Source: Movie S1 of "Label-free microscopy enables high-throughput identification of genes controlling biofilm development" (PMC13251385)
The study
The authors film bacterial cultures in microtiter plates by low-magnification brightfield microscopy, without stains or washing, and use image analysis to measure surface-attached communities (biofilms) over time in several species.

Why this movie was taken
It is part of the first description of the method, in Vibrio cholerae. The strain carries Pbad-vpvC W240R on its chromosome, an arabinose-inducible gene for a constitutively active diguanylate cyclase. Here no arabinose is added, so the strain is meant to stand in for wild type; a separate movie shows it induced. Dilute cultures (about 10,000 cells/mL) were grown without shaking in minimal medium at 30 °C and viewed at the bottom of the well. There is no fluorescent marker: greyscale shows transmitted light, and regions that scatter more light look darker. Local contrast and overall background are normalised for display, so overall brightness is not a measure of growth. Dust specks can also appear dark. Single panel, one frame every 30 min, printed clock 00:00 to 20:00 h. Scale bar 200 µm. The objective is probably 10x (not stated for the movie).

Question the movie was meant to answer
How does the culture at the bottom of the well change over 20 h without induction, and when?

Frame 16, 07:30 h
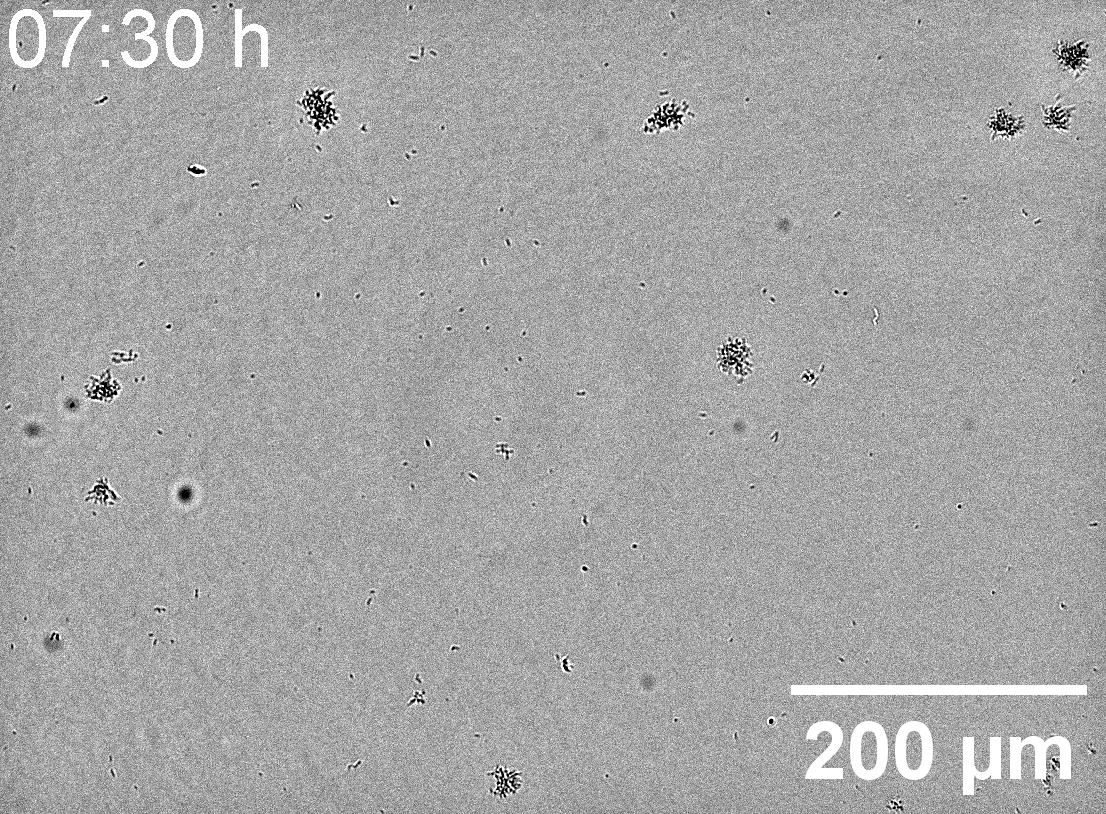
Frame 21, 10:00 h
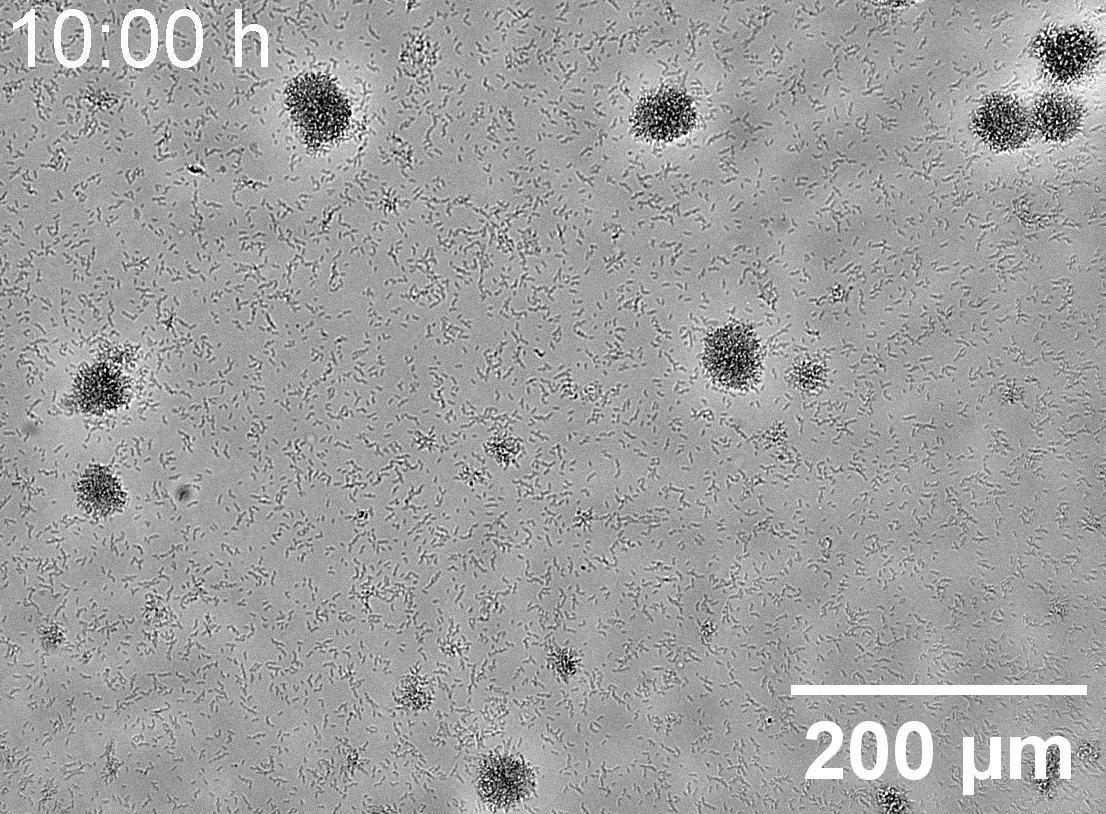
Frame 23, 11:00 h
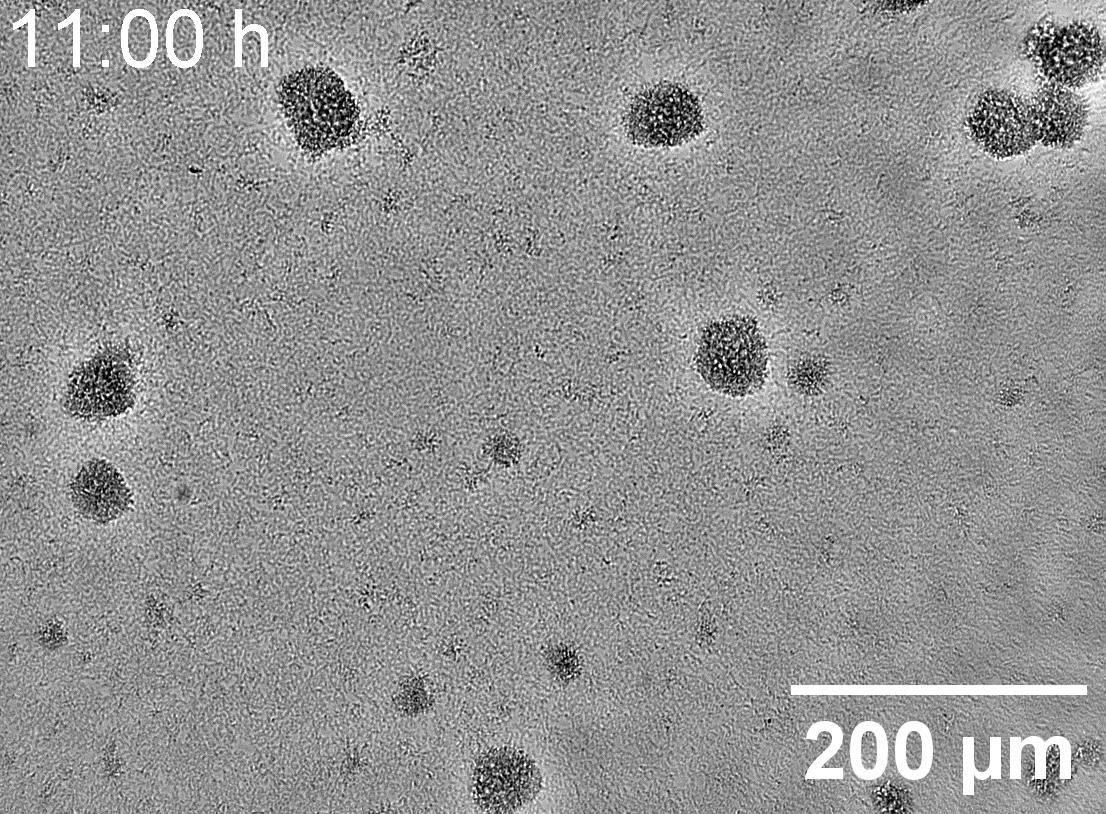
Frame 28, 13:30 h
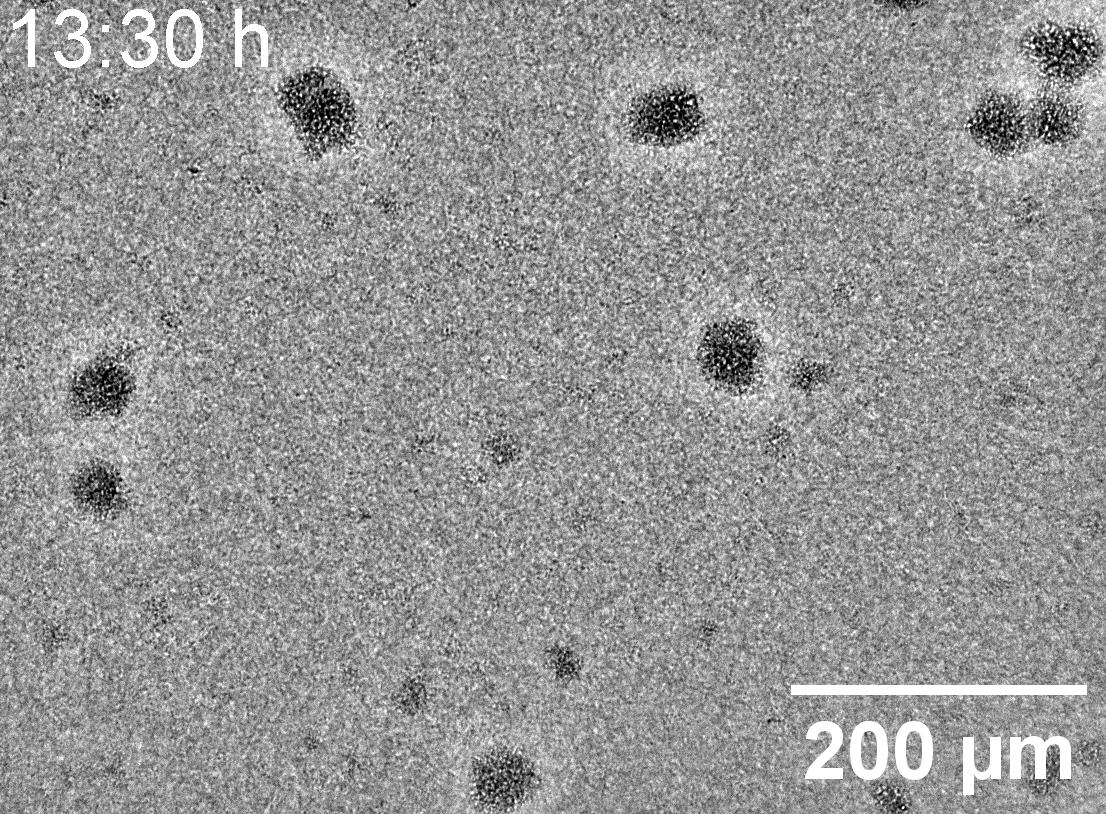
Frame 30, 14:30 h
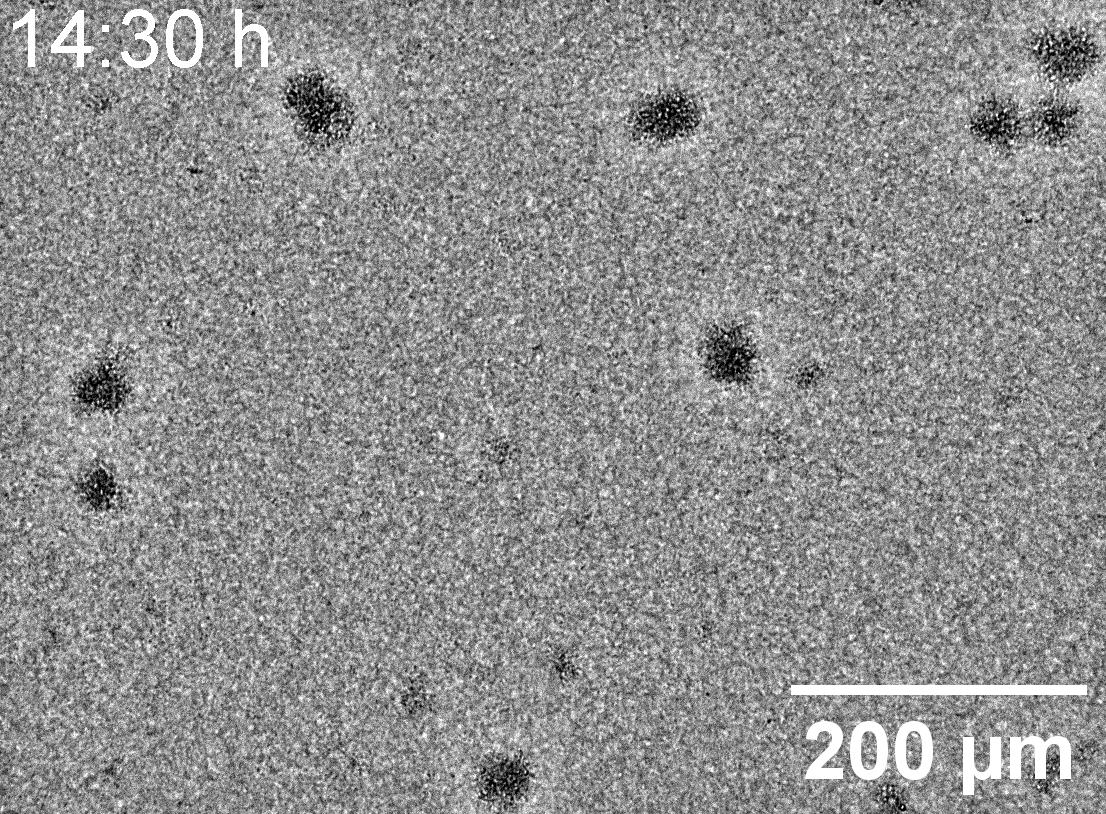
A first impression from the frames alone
Three colonies of different size erode back to about their own 7-8 h width, as if the resistant core records an earlier switch. Seen: the central colony is about 25-28 µm wide at 7.5 h, peaks near 50 µm and stalls near 30-35 µm. Its satellite is about 11 µm at 7.5 h, reaches about 25 µm and is back to roughly 10 µm by 16-16.5 h. The lower far-side colony is roughly 18-20 µm at 7.5 h by eye, peaks near 44 µm and ends near 20-22 µm. Dispersal thus seems to remove a layer roughly 8-11 µm deep whatever the colony size. Inference: either a fixed depth is peeled off, or the core is 'date-stamped', with cells or matrix laid down before about 7.5-8 h holding and later additions being releasable. A date stamp would put the matrix or c-di-GMP decision about four hours before visible dispersal, around when recruitment of lone cells surges. In other work, HapR lowers matrix expression at high density, which makes this plausible, but the movie shows neither signal. Sizes are rough and come from projected outlines.

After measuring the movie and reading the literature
Colonies shrink to size-scaled cores; timing undecided
In one well, all 13 cholera biofilm colonies measured shrank to about half to 70% of their greatest width, with bigger colonies losing more from each side; none was back to its 7.5 h width by 15-16.5 h, and the movie cannot say whether the leftover core marks some later time.

The movie cannot settle the date-stamp idea: no cell ages or matrix are visible, there is one dispersing well, and a core dated to about 9-9.5 h fits as well as any proportional rule. What can be tested is the reader's specific claim, that colonies erode by a constant layer back to their 7-8 h width.

Colonies of Vibrio cholerae do grow, peak near 12 h and shrink to a core, in 13 of 13 measured. Drift is negligible, and uniform dimming does not shrink a pasted colony. In the induced movie, where c-di-GMP stays high, 10 of 10 sampled colonies end at 0.90 or more of their maximum width.

The specific claims fail. With the same edge rule early and late, the core at 15-16.5 h is wider than at 7.5 h in 13 of 13, by 1.5-1.8 times. The reader's match appears if the loosest rods are outlined early. Loss per side lies in 8-11 µm in only 3-4 of 13, and the slope of core on peak width excludes a fixed depth. Nor is there a stall: 6 of 6 large colonies lose about 1 µm/h from 15 to 20 h.

Core width is 0.61 of peak in eight isolated colonies, 0.48-0.71 in all 13. But a single free date predicts as well (error 0.088 v 0.084, n=8; 0.100 v 0.117, n=13), because colonies grow in step. One result goes against a plain reading: grown-out 7.5 h outlines match the core better than peeled peak outlines in 12 of 13. Rescaling instead of peeling drops this to 8 of 13, and 9 h outlines do as well or better in 8 of 13.

Confocal work from the same group already shows peripheral dispersal, slowing, about 25% of cells staying, and inward compression. A width ratio of 0.61 would give 23% of volume, but only with unchanged height and density; Fig 1A shows the 18 h cores of what looks like this field as very faint, so the real residue is probably smaller. The paper plots only averaged biomass and warns that planktonic scatter makes residual fractions unreliable. The S2 figure itself could not be opened.

So this is most likely known incomplete dispersal. The only addition is that core size scales with colony size in 13 colonies of one well. Colonies founded at different times, with early cells marked and planktonic cells washed away, would separate the remaining readings.

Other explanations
1. Date stamp at 7.5-8 h: widths go against it in 13 of 13 with matched edges; leave-one-out error 0.56-0.63 against 0.08-0.12 for fraction of peak. For it: dilated 7.5 h outlines beat eroded peak outlines in 12 of 13, but those areas were matched by construction, 9 h outlines do as well or better in 8 of 13 (rescaled), and the repeatability ceiling is only 0.52-0.89. About 5%.

2. Date stamp at about 9-9.5 h: fits the 15-16.5 h widths as well as a constant fraction does. Against: the matched time moves to about 9 h by 20 h because there is no stall. Not excluded. About 15%.

3. Fixed depth: leave-one-out error 0.19-0.57 against 0.08-0.12; the slope interval excludes 1 in all four versions. About 2%.

4. Visibility: rims hidden by planktonic scatter. Uniform-dimming controls argue against it, but local contrast normalisation, the paper's caution and the faint 18 h cores in Fig 1A mean absolute core size is uncertain. About 8% as main cause.

5. Inward compression of remaining cells (reported in PMC11627390): may add to shrinkage; not measurable here.

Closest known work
PMC11627390 (opened), nearest: V. cholerae dispersal starts at the periphery, slows after about 5 h in 3 of 5 biofilms, about 25% of cells never disperse and are enriched in the core, remaining cells compress inward; without rbmA dispersal is nearly complete. Same: peripheral loss, slowing, residual core. Left as new: only the scaling of core with colony size in 13 colonies of one well; I found no such comparison in the passages read.

PMC7768729 (opened): about 6% of wild-type biomass left at 16 h; lapG and rbmB needed.

PMC11275835 (opened): matrix genes higher at the periphery, hapR rises with maturation; does not test core retention.

PMC11695861 (opened): matrix production falls with age and RbmB trims surface VPS, easing release; core size not measured in the passages read.

PMC6872173 (opened): quorum sensing represses biofilms and promotes dispersal in a live-cell assay.

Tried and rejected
(a) Fixed depth: rejected. (b) Finding a unique stamp time: failed; core width correlates with width at almost every time (0.78-0.98 from 7.5 to 12 h), because 7.5 h width predicts peak width at r=0.97-0.98. (c) Claiming proportional loss over a stamp: withdrawn, since the models tie. (d) Shape memory: went partly against my reading. Dilated early outlines beat eroded peak in 12 of 13, but the result depends on the method (rescaled: 8 of 13, 4 of 8 isolated) and is not specific to 7.5 h. Core centroids lie nearer the founder than the peak centre in 8 of 12, mostly by under 1.5 µm, with the largest case a merged colony. (e) Uniform contrast loss: did not shrink widths. (f) A run including a texture-based edge returned nothing; texture was not rerun.

